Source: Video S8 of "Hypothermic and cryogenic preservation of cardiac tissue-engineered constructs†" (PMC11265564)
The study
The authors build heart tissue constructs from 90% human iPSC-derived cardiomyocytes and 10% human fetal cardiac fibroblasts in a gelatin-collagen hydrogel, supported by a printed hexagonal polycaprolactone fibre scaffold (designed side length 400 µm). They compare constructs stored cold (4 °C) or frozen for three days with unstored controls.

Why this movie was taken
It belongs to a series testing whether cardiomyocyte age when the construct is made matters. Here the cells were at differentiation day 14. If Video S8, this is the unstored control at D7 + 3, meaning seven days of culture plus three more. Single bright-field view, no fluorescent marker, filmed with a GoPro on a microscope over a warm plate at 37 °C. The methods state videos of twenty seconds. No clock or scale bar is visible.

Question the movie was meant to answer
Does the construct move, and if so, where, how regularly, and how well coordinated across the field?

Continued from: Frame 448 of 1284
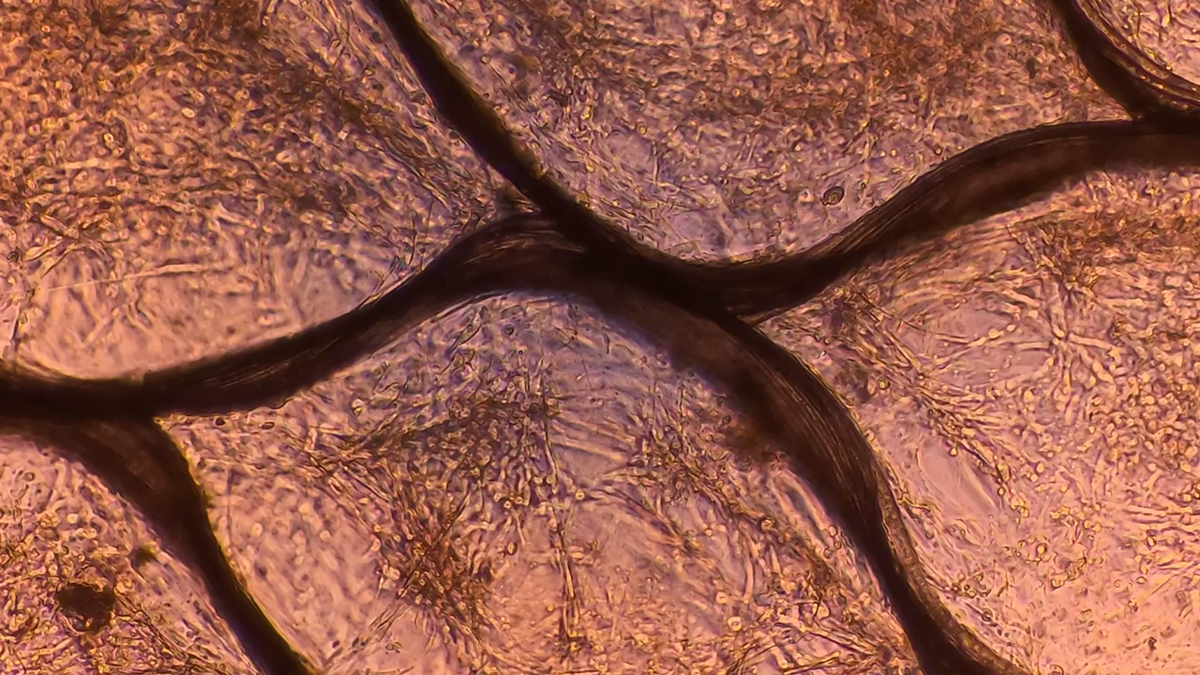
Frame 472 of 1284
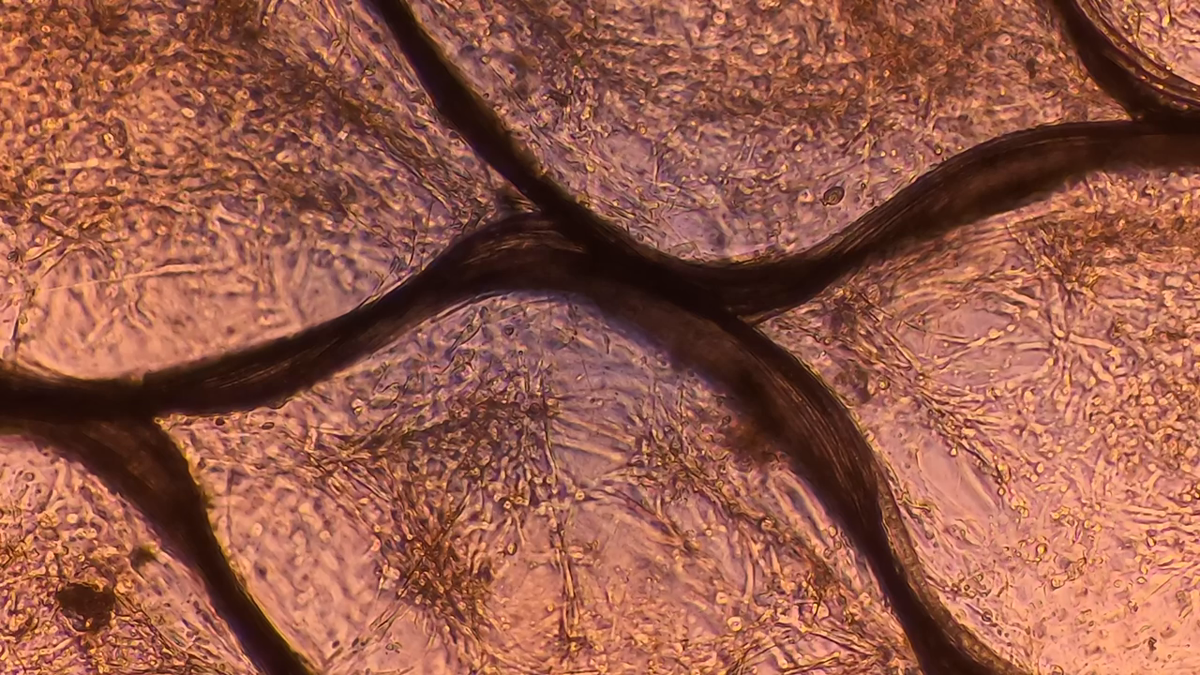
The tissue makes no contraction. In the right-hand compartment, the strands that arc between the scaffold wall and the sparse gel keep their curvature. Because they are bowed, rising tension should straighten them before it moves the stiffer wall. The node they curve around also holds its place, and the dense cell band above it does not draw the strands toward itself.

If the clip lasts about twenty seconds, this adds roughly 0.37 seconds and extends the run without a local twitch to about 7.4 seconds. Regular, strong local beating above about 8 per minute is now unlikely. The unchanged bow also gives no support to a nearly isometric twitch strong enough to load these strands, though a small or out-of-focus one could be missed. Slow or intermittent pacing, weak force and electrical silence remain unresolved.

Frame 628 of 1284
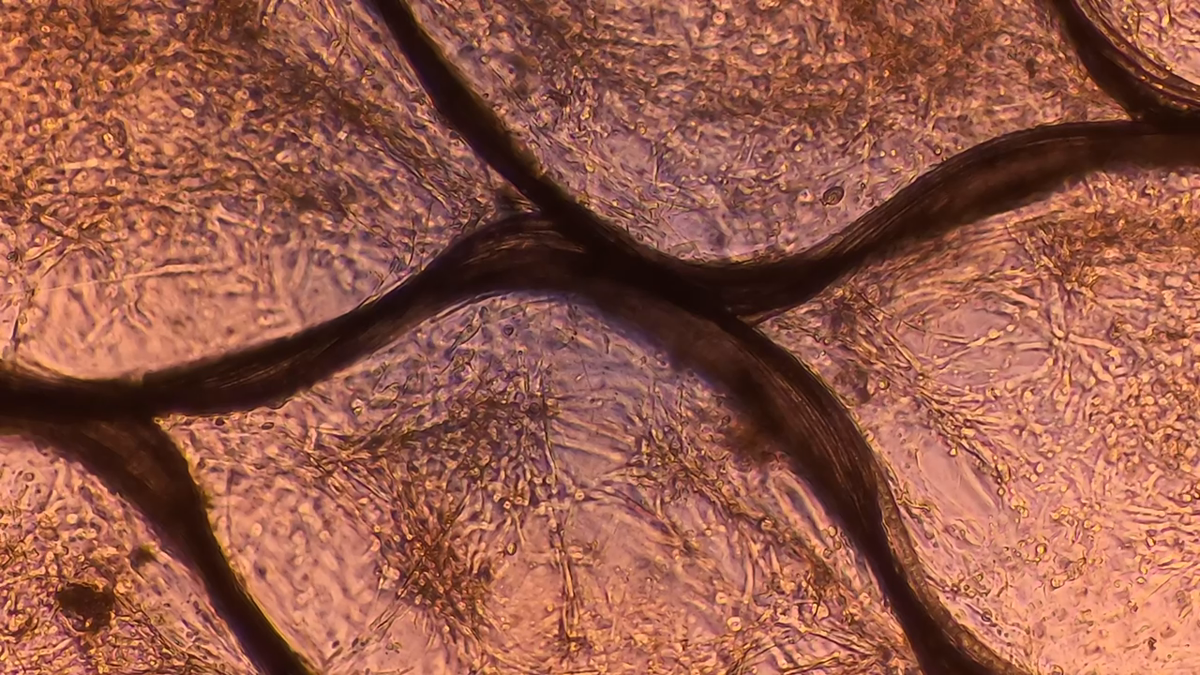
The tissue again shows no beat of its own. In the right-hand compartment, the cells at the node keep their reach, and the beaded process crossing the sparse gel toward it neither tightens nor slackens. The field continues its faint shared sway about once a second, with cells and walls moving together, while neighbouring cells do not move relative to one another.

If the clip lasts about twenty seconds, these 2.4 seconds contain no strong local twitch, and the run without one reaches about 9.8 seconds. Strong local beating above about 6 per minute is therefore unlikely.

If the cardiomyocytes are electrically silent, immaturity is one possible cause. Young iPSC-derived cells generally have little of the potassium current IK1 that holds resting voltage negative, which usually favours self-pacing. Moderate depolarisation inactivates many sodium channels, but such cells can still fire with a slow upstroke carried by L-type calcium current [PMC10751953]; only stronger depolarisation would be expected to block firing. Bright-field cannot test that, nor exclude weak force or slow pacing.

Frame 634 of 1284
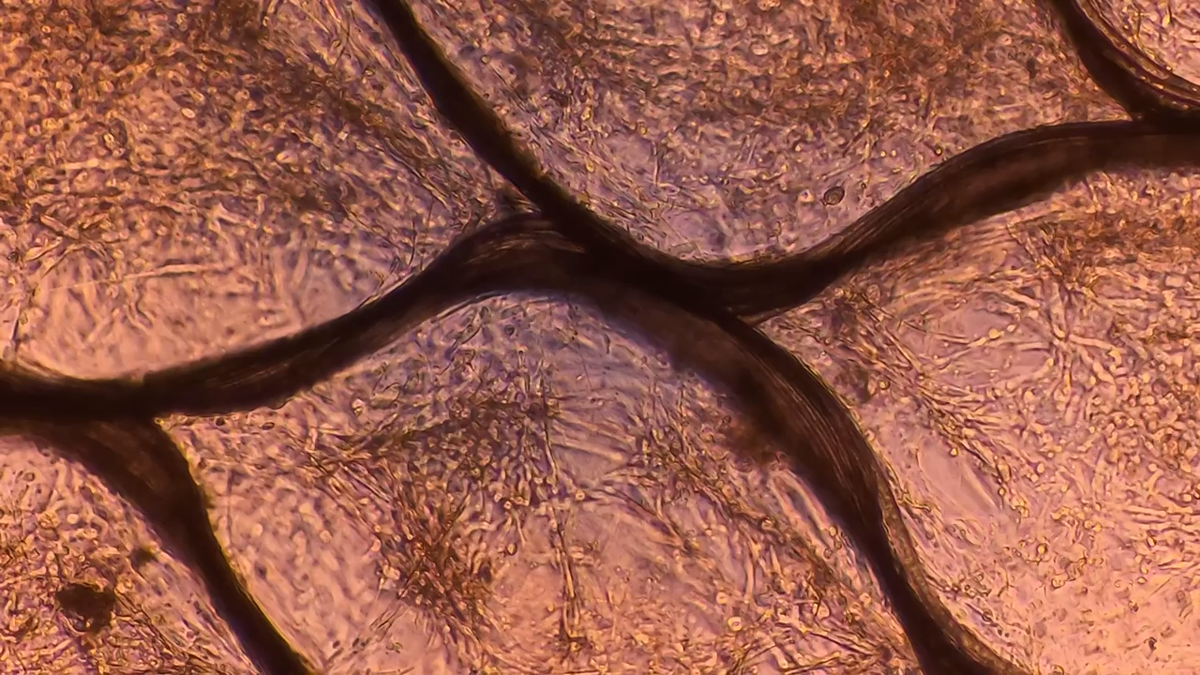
The construct is jolted as a whole in this brief interval, but the tissue does not contract. Cells, gel strands and scaffold walls lurch together by roughly half a micrometre, and the lurch reverses direction between one moment and the next. In the right-hand compartment, the cells radiating from the node and the beaded process crossing the sparse gel keep their arrangement relative to the scaffold wall, and the softened outlines around the node reflect the motion rather than shortening.

If the clip lasts about twenty seconds, only about 0.1 seconds has passed. Twitches in young iPSC-derived cardiomyocytes generally take longer to reach peak shortening, because calcium must accumulate before enough cross-bridges pull, and they should move the node or band against the stiffer scaffold. A lurch that carries wall and cells alike and reverses this fast is probably a knock to the dish, stage or camera. It therefore says nothing about whether the cardiomyocytes are in diastole, firing weakly or electrically silent.

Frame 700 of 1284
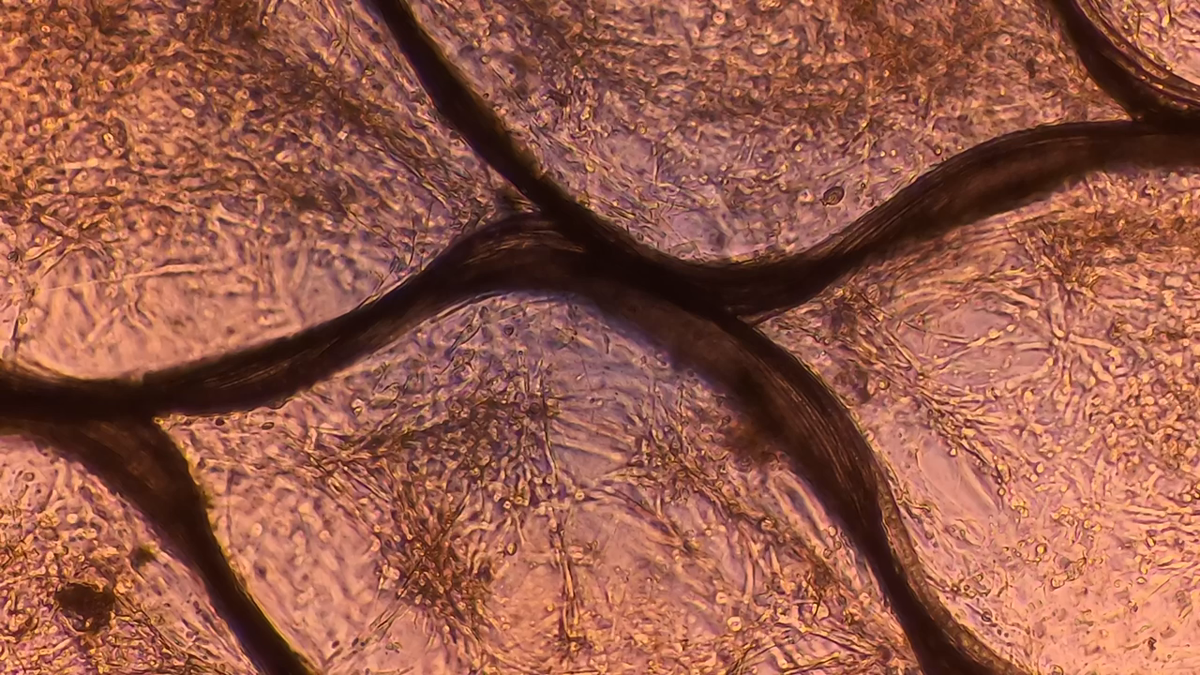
The tissue makes no contraction, and the jolt at the start of this interval settles within about 0.15 seconds without any cell being left displaced against the scaffold. Around the left-hand wall junction, the cells fringing the scaffold, the rounder cells in the gel beside it and the strand cluster beyond keep their spacing. The right-hand node is equally still, so neither region is visibly pulling on its surroundings. The faint shared sway of cells and walls then resumes.

If the clip lasts about twenty seconds, this adds roughly one second and brings the time without a local twitch to about 10.9 seconds, setting the jolt aside. Strong, regular local beating above about 6 per minute is unlikely. Many of the rounder cells may be weakly spread and poorly placed to transmit force, whatever their type, but the elongated strands are still too. Slow or intermittent pacing, weak force and electrical silence remain open.

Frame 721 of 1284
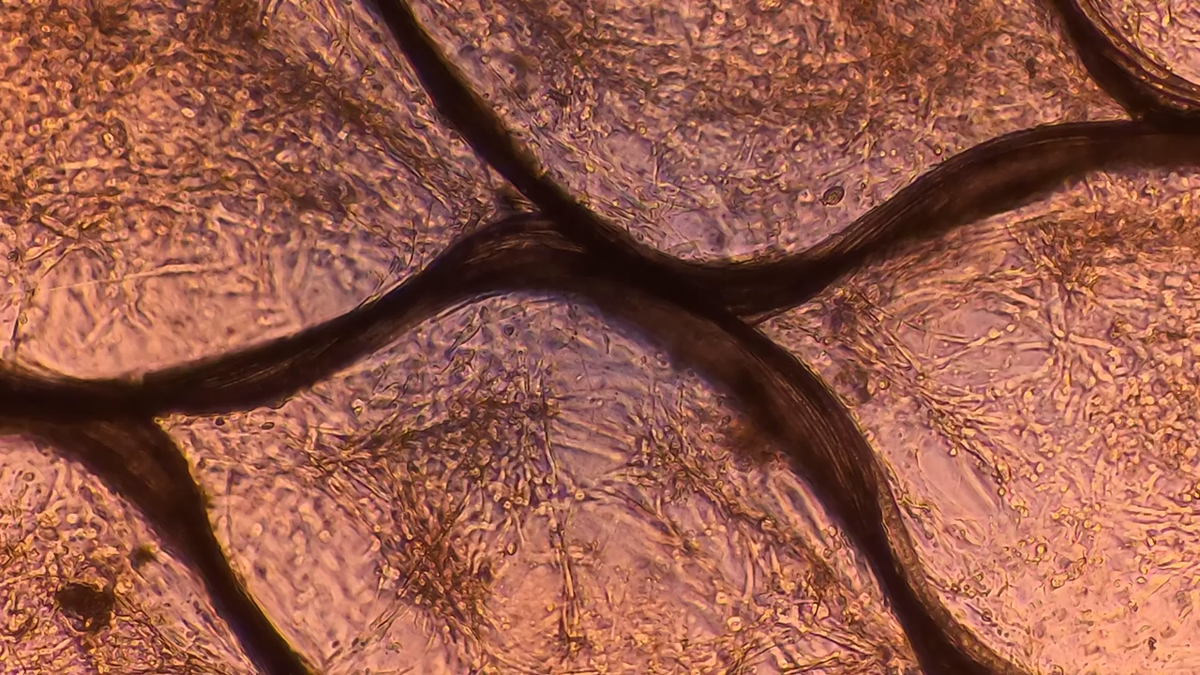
The tissue makes no contraction, this time judged around the central scaffold junction, where three compartments meet. The cells wedged into the fork between the walls, the fine parallel strands under the arch and the starburst-like cluster below them all keep their spacing from one another and from the scaffold. Cells on opposite sides of the wall are equally still, so the frames give no evidence either for or against excitation crossing or bypassing it.

If the clip lasts about twenty seconds, this adds roughly 0.33 seconds and brings the time without a local twitch to about 11.2 seconds. The ceiling for strong, regular local beating stays near 5 to 6 per minute. Slow or intermittent pacing, weak force and electrical silence remain open.

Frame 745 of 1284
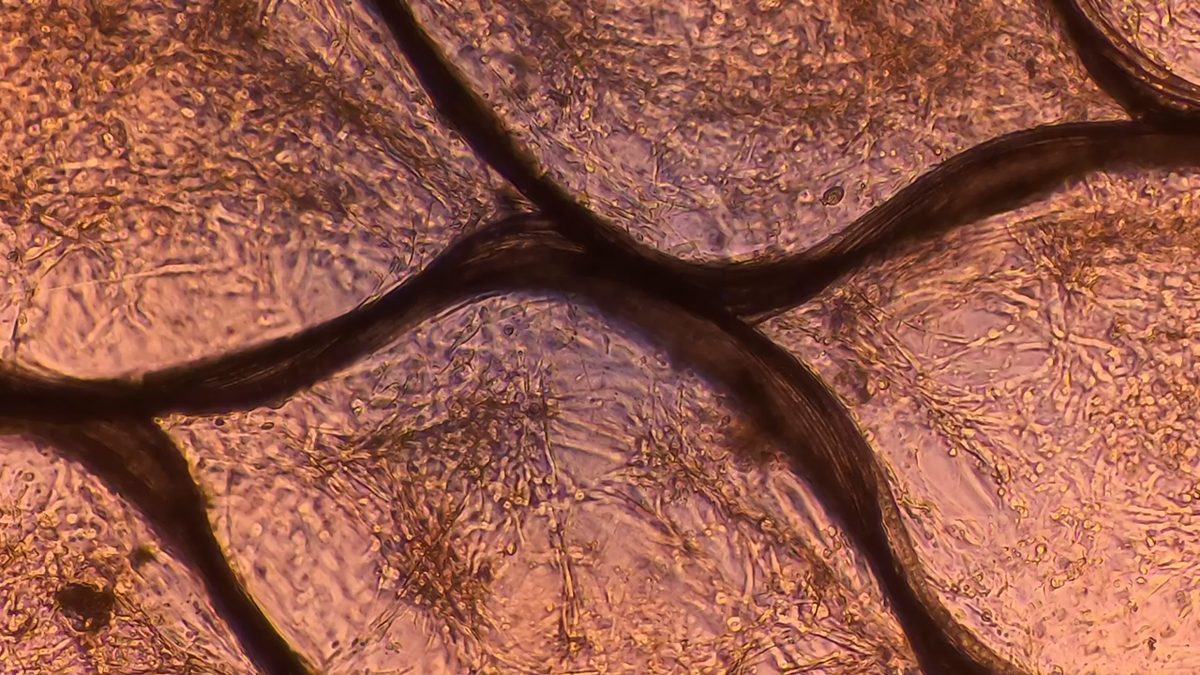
The tissue makes no contraction, with no visible twitch on either side of the scaffold wall that descends from the central junction. On the central-compartment side, the elongated cells lying side by side next to the wall and the branching strand that runs toward it keep their shape and spacing. The cells lining the opposite face are equally still. The shared sway carries all of them, wall included, by about 0.2 µm. Cells this close to a stiff wall would shorten little even if they fired, but the branching strand reaches into softer gel, where a strong pull should show, and it does not move against the wall. The dense clump against the wall is out of focus, so a small twitch there could be missed.

If the clip lasts about twenty seconds, this adds roughly 0.37 seconds and takes the time without a local twitch to about 11.6 seconds. The balance between slow or intermittent pacing, weak force and electrical silence is unchanged.

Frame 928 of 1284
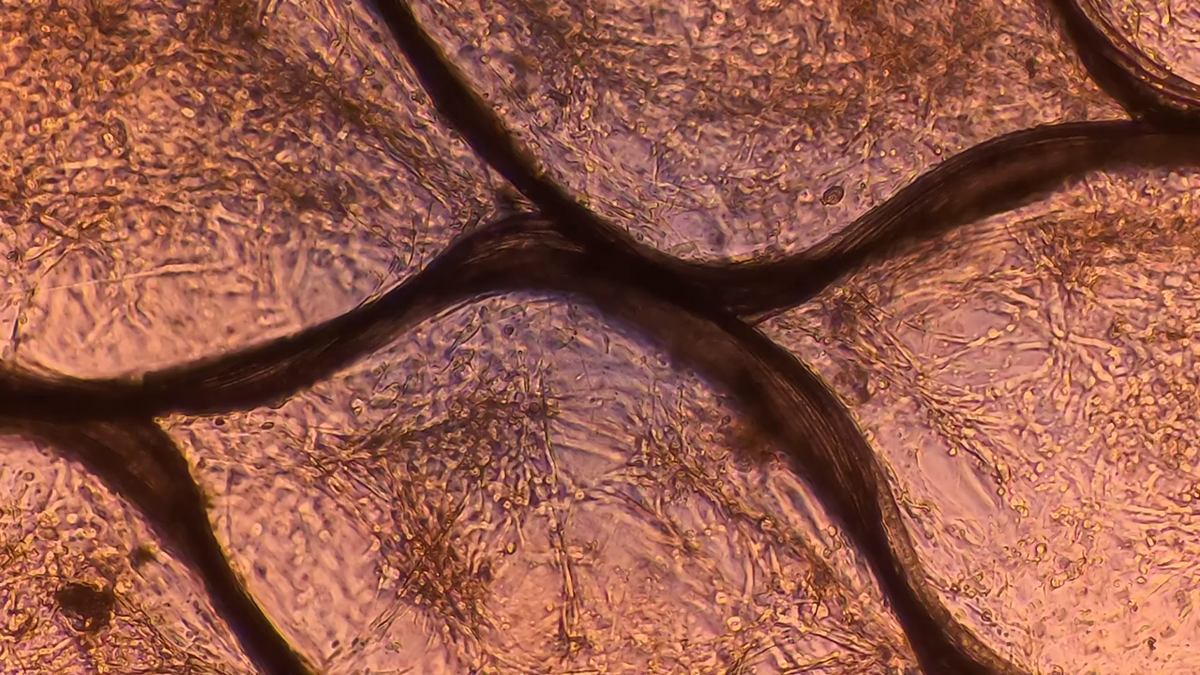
The tissue shows no net change in shape and no resolvable twitch. In the right-hand compartment, the cells radiating from the node, the beaded process crossing the sparse gel and the dense band above them keep the same spacing from the scaffold wall. Across the interval the field sways about three times by roughly 0.2 µm, but cells and walls move together and no region converges on a point.

If the clip lasts about twenty seconds, these 2.9 seconds hold no strong local twitch, and the time without one reaches about 14.5 seconds. Strong local beating above about 4 per minute is unlikely.

The rate ceilings apply only to contraction in view. Cardiomyocytes here could still pace regularly at about one per second if each calcium transient recruited too few cross-bridges to deform the gel. The sway has about that rhythm, but because nothing in view deforms with it, its source could be contracting tissue elsewhere in the construct or simple vibration. Weak beating, slow or intermittent firing and electrical silence remain open; coordination cannot be judged.

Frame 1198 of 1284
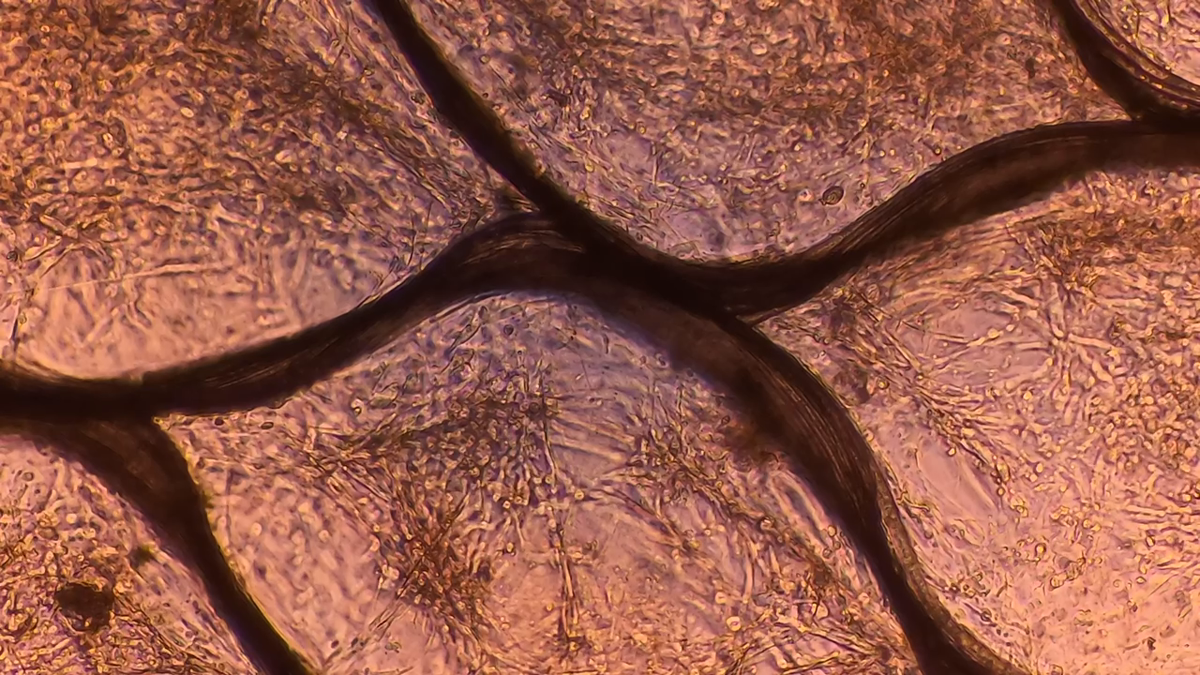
The tissue shows no resolvable twitch and no lasting change in shape. In the right-hand compartment, the radiating cells, the beaded process and the diagonal strands keep their positions relative to the scaffold wall. The field sways as one piece about four times, again roughly once a second if the clip lasts about twenty seconds.

These 4.2 seconds contain no strong local twitch, so occasional strong beats are now unlikely as well as regular ones. The persistence of the sway makes a rhythmic source likely, either beating tissue outside the view that tugs the construct bodily or a steady vibration; the shared motion of cells and walls cannot separate them.

Very weak contraction in view remains possible. Young iPSC-derived cardiomyocytes generally have sparse T-tubules and poorly aligned myofibrils, so calcium release is less synchronous and force less directed. Electrical silence would look the same. If the movie shows the cold-stored construct, incomplete recovery from storage is another possible cause.

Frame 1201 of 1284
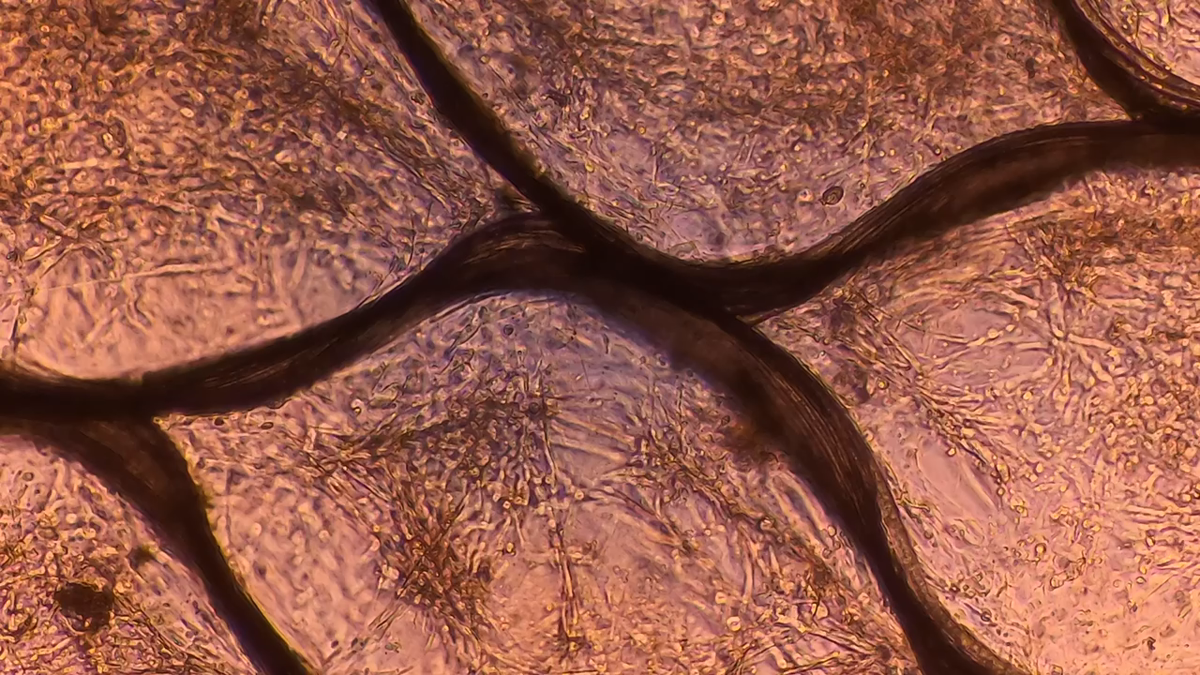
The tissue makes no resolvable contraction over this brief interval. On both sides of the left arm of the central scaffold junction, the cells stay put: the small rounded cells under the wall, the slender processes fanning into the fork above it, and the dense strand cluster below all keep their distance from the scaffold and from one another. Fine texture looks slightly crisper across cells and scaffold alike, which points to image processing rather than to cells shortening.

If the clip lasts about twenty seconds, only about 0.05 seconds has passed. Calcium release and cross-bridge recruitment in young iPSC-derived cardiomyocytes generally need longer than this to build a full twitch, so the stillness argues only against a fast, strong upstroke at this moment. Weak rhythmic beating, slow or intermittent firing and electrical silence remain as open as before.

